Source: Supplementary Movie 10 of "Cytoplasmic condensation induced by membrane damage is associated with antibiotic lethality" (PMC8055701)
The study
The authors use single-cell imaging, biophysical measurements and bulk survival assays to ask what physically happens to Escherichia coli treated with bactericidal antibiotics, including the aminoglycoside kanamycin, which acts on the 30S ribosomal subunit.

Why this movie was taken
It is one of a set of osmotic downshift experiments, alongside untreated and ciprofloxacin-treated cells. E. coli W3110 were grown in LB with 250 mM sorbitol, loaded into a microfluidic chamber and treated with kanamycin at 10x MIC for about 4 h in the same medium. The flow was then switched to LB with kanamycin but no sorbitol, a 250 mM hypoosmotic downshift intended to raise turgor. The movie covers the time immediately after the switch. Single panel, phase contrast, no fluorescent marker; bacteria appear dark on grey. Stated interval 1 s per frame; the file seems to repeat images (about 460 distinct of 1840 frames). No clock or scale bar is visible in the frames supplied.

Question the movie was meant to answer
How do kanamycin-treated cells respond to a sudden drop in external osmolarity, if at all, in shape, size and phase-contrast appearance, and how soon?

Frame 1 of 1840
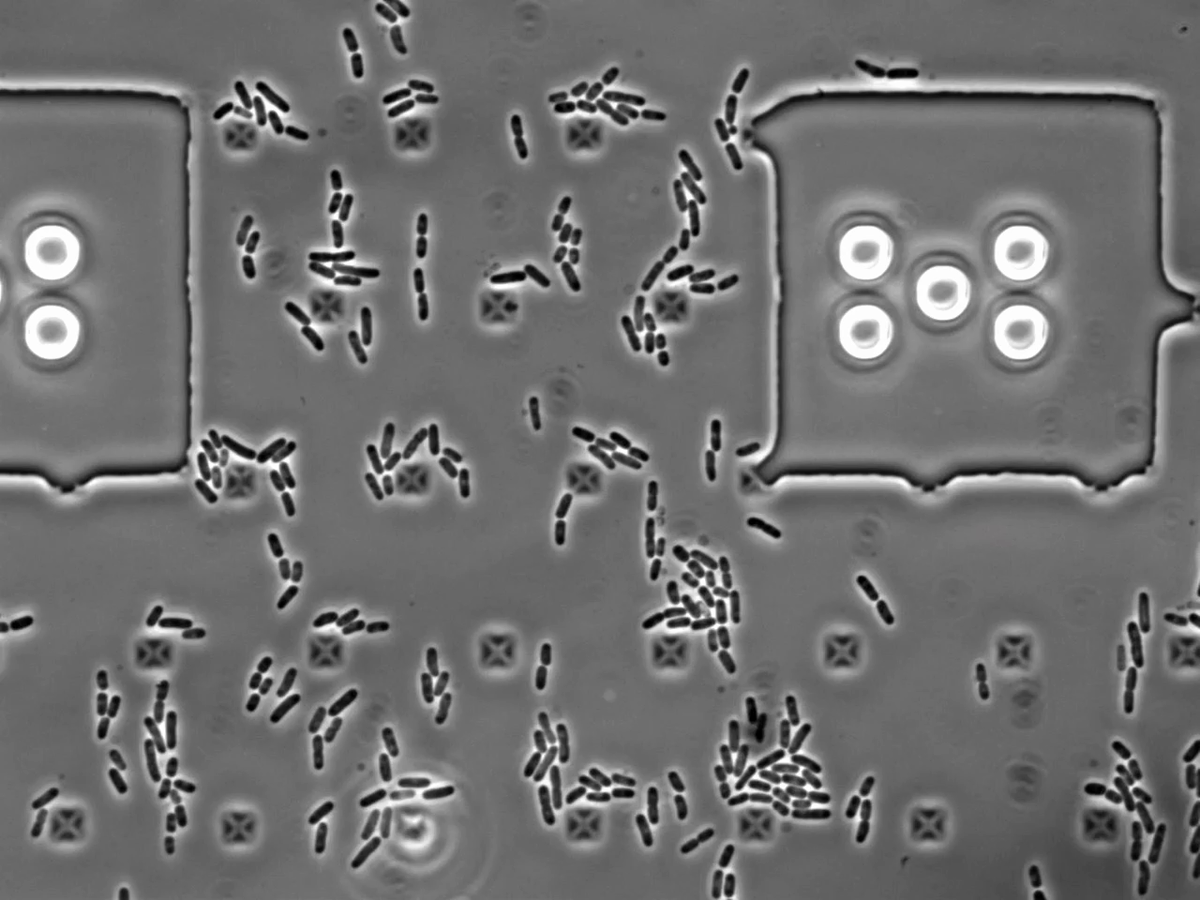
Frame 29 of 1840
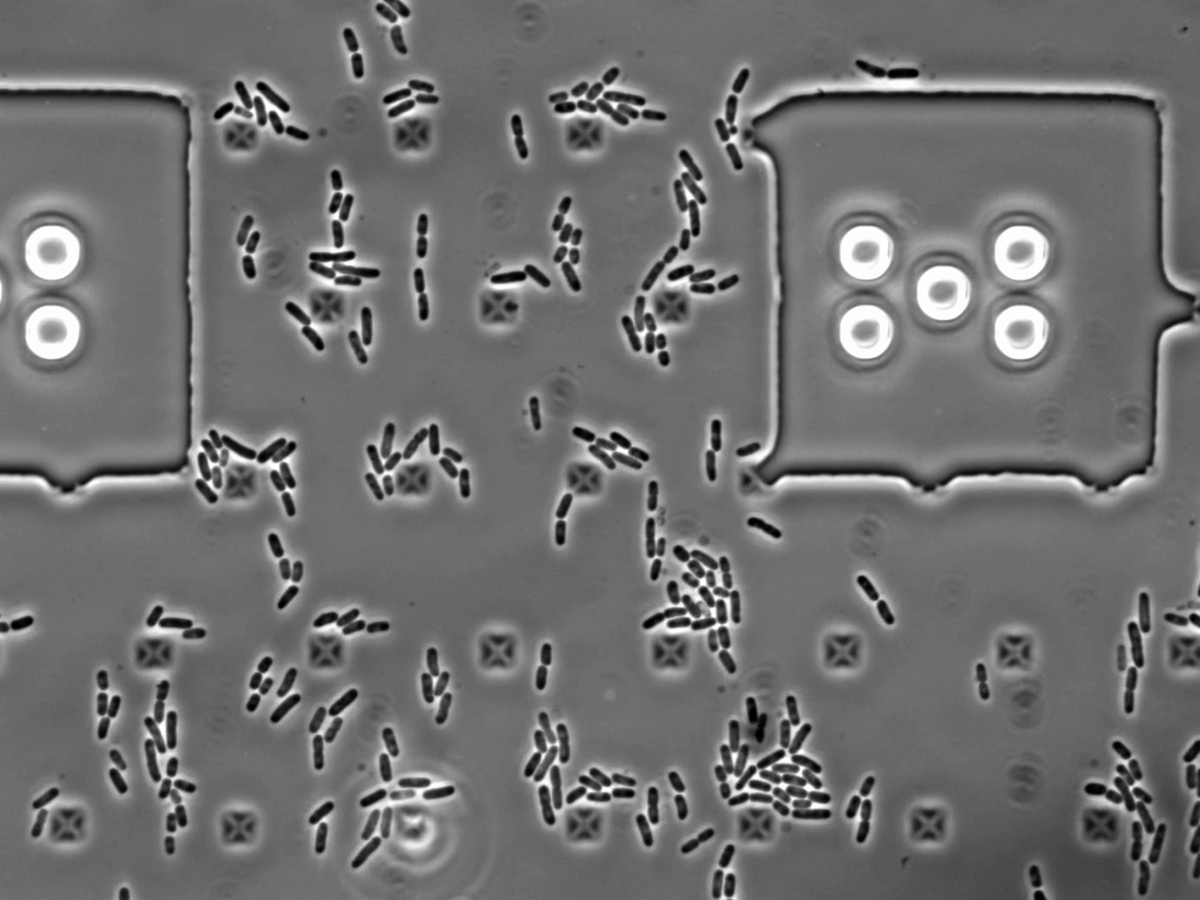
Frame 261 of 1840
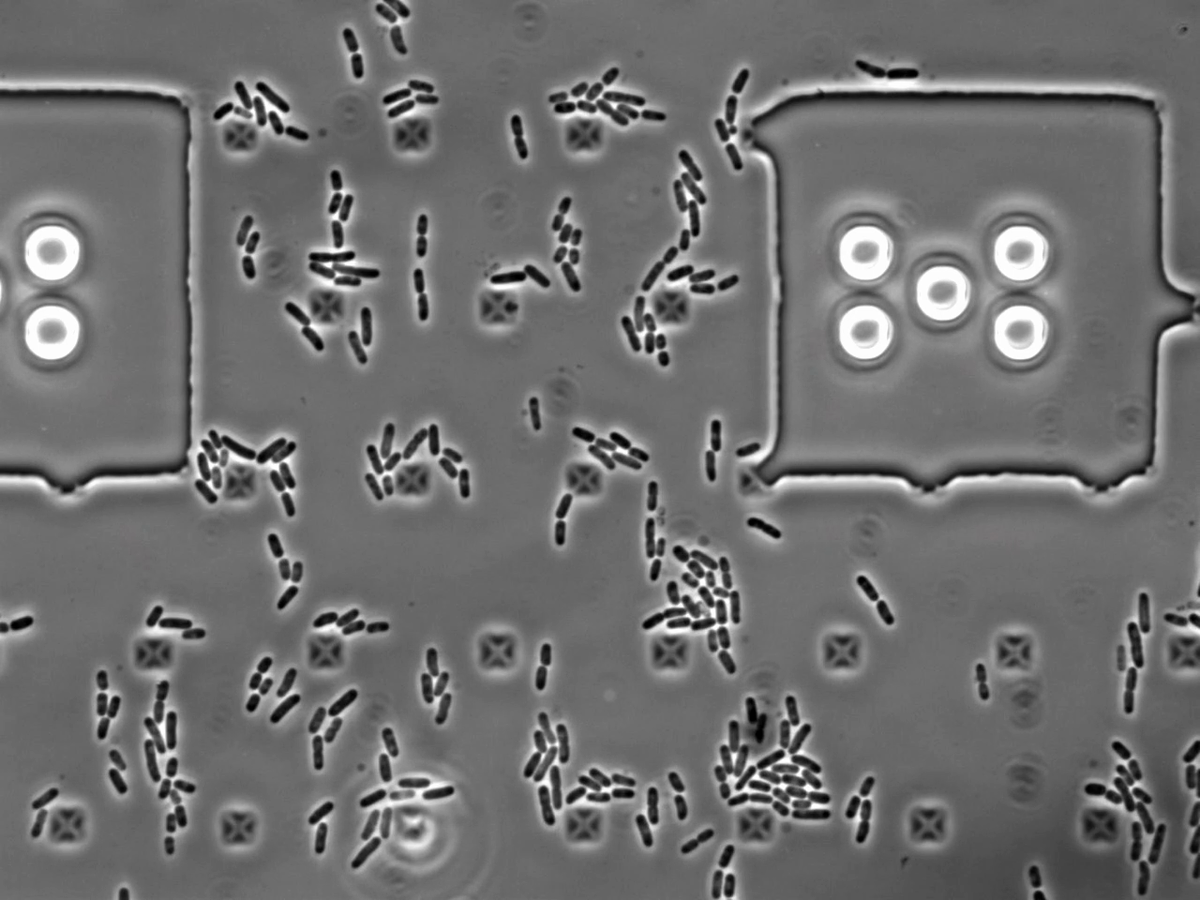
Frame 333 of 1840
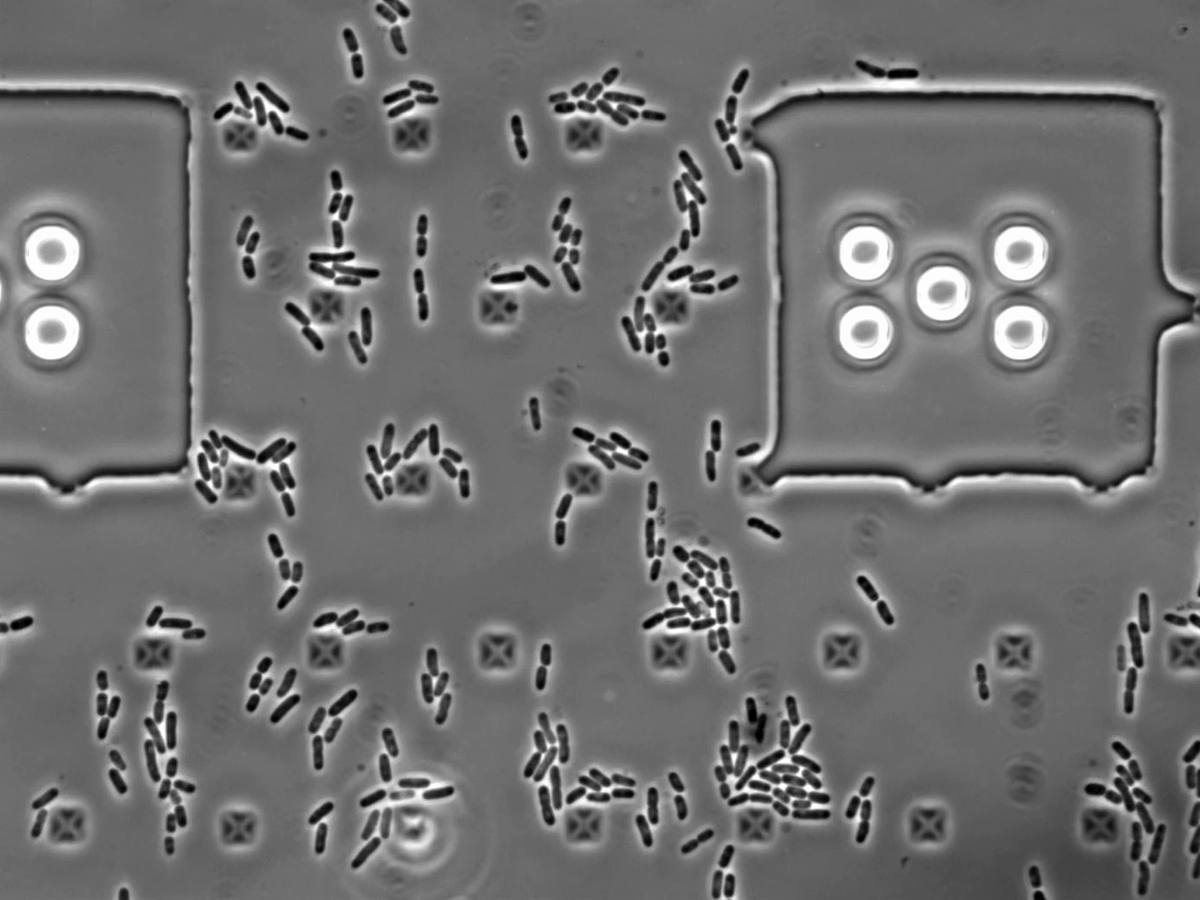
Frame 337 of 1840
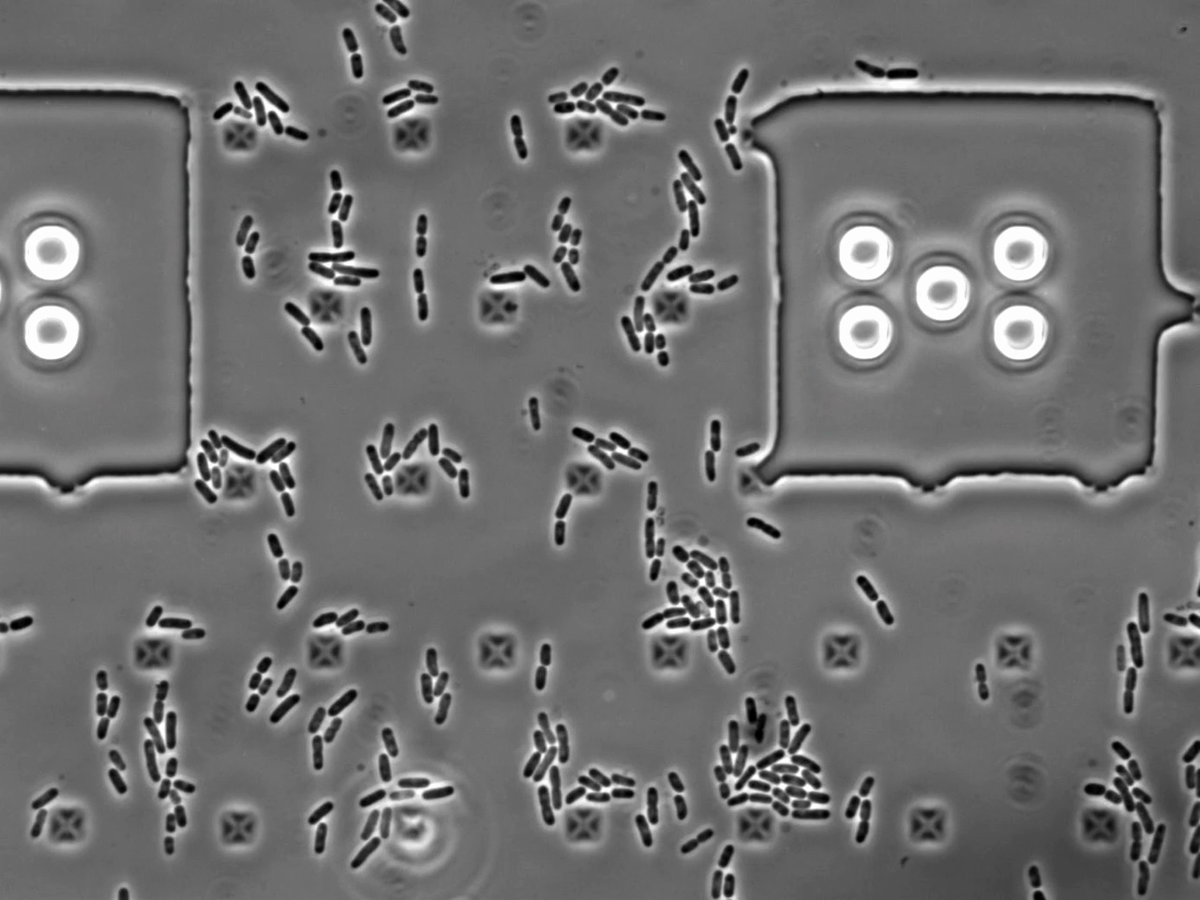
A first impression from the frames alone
Contents fade after a downshift with no detectable swelling and no lysis. The typical rod ends about 13% paler. Average length ends about 2% shorter, and no cell bulges or bursts. Water entry alone would dilute the cells only by expanding them, so loss of material behind a shape-keeping wall is the better inference. It implies an inner membrane too permeable to build much extra turgor, combined with a wall that survives. Kanamycin-treated cells without a downshift also fade over hours, so the shock need not be the cause.

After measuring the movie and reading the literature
Kanamycin-treated bacteria slowly pale without bursting
In this one movie, recorded after sugar was removed from the medium, 115 of 142 tracked kanamycin-treated E. coli became at least 5% paler and none lost half its darkness; how much of this is focus, and whether the osmotic drop caused it, are not settled.

The tests that would settle this are missing: there are no pre-switch frames, no matched unshifted kanamycin chamber, no dry mass and no leakage marker. A focus-matched comparison was attempted and no early and late images matched. The claim kept is therefore narrow.

What is seen. Of 142 tracked kanamycin-treated cells, 115 ended more than 5% paler and 86 more than 10%; 7 ended darker and none lost half its darkness. Median darkness ended at 0.871 of its start. Length ended at 0.981 and width at 1.002. A whole-field search found no region below 0.6 of its starting darkness, although the same search found lysis in Movie 1.

How far to trust it. Of the 0.128 fall, 0.077 lies across gaps containing focus jumps. A whole-field mask gives 9.4%, halos fall 20%, and darkness rises in frames 530-650. Yet darkness declines within each of the three longer windows, in 79-87% of cells; a cell's loss in one window predicts its loss in the next; and its sensitivity to focus does not predict its final loss. Neighbours differ and position does not matter. Some paling is real; 13% is not a secure size.

Swelling. Untreated cells after the same shift lengthen about 3% and darken 6-7% early (17 cells). Movie 10 shows neither. Kanamycin-treated cells may lack this response, or it ended before frame 1. Turgor is untested.

Cause. Kanamycin-treated cells without a shift also pale: 20% of 240 cell-windows lose more than 10% in 30 min, and 48% of 21 cells in the worst window. Untreated shifted cells also decline from their peak, from 1.05 to 0.975. The duration is uncertain, about 31 or 7.7 min. The shift is not shown to cause the fade.

Best reading, inferred: uneven loss of material through kanamycin-damaged membranes behind a shape-keeping wall. Phase darkness is not dry mass, and what leaves is unknown.

Known work. The source paper proposes such leakage and defines lysis as becoming entirely phase-light. Fig. 7c shows one such cell among dark neighbours. Its statement that typical cells lyse immediately is not borne out by the 142 cells tracked here. Shape-keeping leakers after downshift are known in channel mutants. What is new is a count and a partial, uneven paling in one movie: a modest correction.

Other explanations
1. Swelling finished before frame 1; what remains is osmolyte release or recovery (about 20%). For: no pre-switch frames; the darkening of Movie 8 (17 cells) is absent here; untreated cells also decline, 1.05 to 0.975 by the whole-field mask, close to the 9.4% here. Against: fading continues to the end and differs between cells; length relaxes only 0.5-1% early.
2. Focus or display drift as the main cause (about 20%). For: 0.077 of 0.128 spans focus jumps, no focus-matched pairs, halo falls 20%. Against: decline within the three windows, persistence per cell, no link with focus sensitivity, no position trend. It certainly contributes.
3. Immediate lysis of typical cells, as the paper words it (under 5% within the recorded frames). Against: 0/142 lose half their darkness; whole-field search. Lysis completed before frame 1 is not favoured, since typical cells are still dark at frame 1 (median depth 0.71).
4. Loss only of small solutes, such as sorbitol or compatible solutes through mechanosensitive channels. This is a sub-case of the best explanation or of rival 1, so it has no separate share; untested.

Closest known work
Nearest: PMC8055701 (source, opened): same experiment; reports membrane damage, leakage and phase-light 'lysis'. Differs: no graded partial fade; says typical cells lyse immediately.
PMC3869158 (opened): downshocked E. coli lacking mechanosensitive channels; some lose GFP in 10-20 s yet stay phase dark, others become cell-shaped ghosts. Same: partial leakage with shape kept. Differs: no antibiotic, mutants, stronger and faster shock.
PMC7406350 (opened): progressive propidium iodide entry under kanamycin, NTP leakage cited; no shift or phase measurement.
PMC9927147 (opened): lysed versus membrane-compromised dead cells under other antibiotics; no graded fade.
PMC6222198 (abstract only): channel abundance and downshock survival.
Left as new: only the count that 0/142 tracked cells lose half their darkness, and the partial, uneven paling.

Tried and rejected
Focus-matched early/late comparison: 0 usable pairs, so the exact size of the fade could not be secured. Focus as the whole cause: disfavoured, not excluded. Position or medium front: no trend. Hidden lysis: whole-field search with Movie 1 as positive control. Fixed-mask fall in Movie 9 (0.68 to 0.55) dropped because cells can move out of fixed masks; local-minimum depth is flat. Late single-cell darkness in Movie 8 not relied on: 17 growing cells, constrictions enter the window. Repeated frames could not be tested.

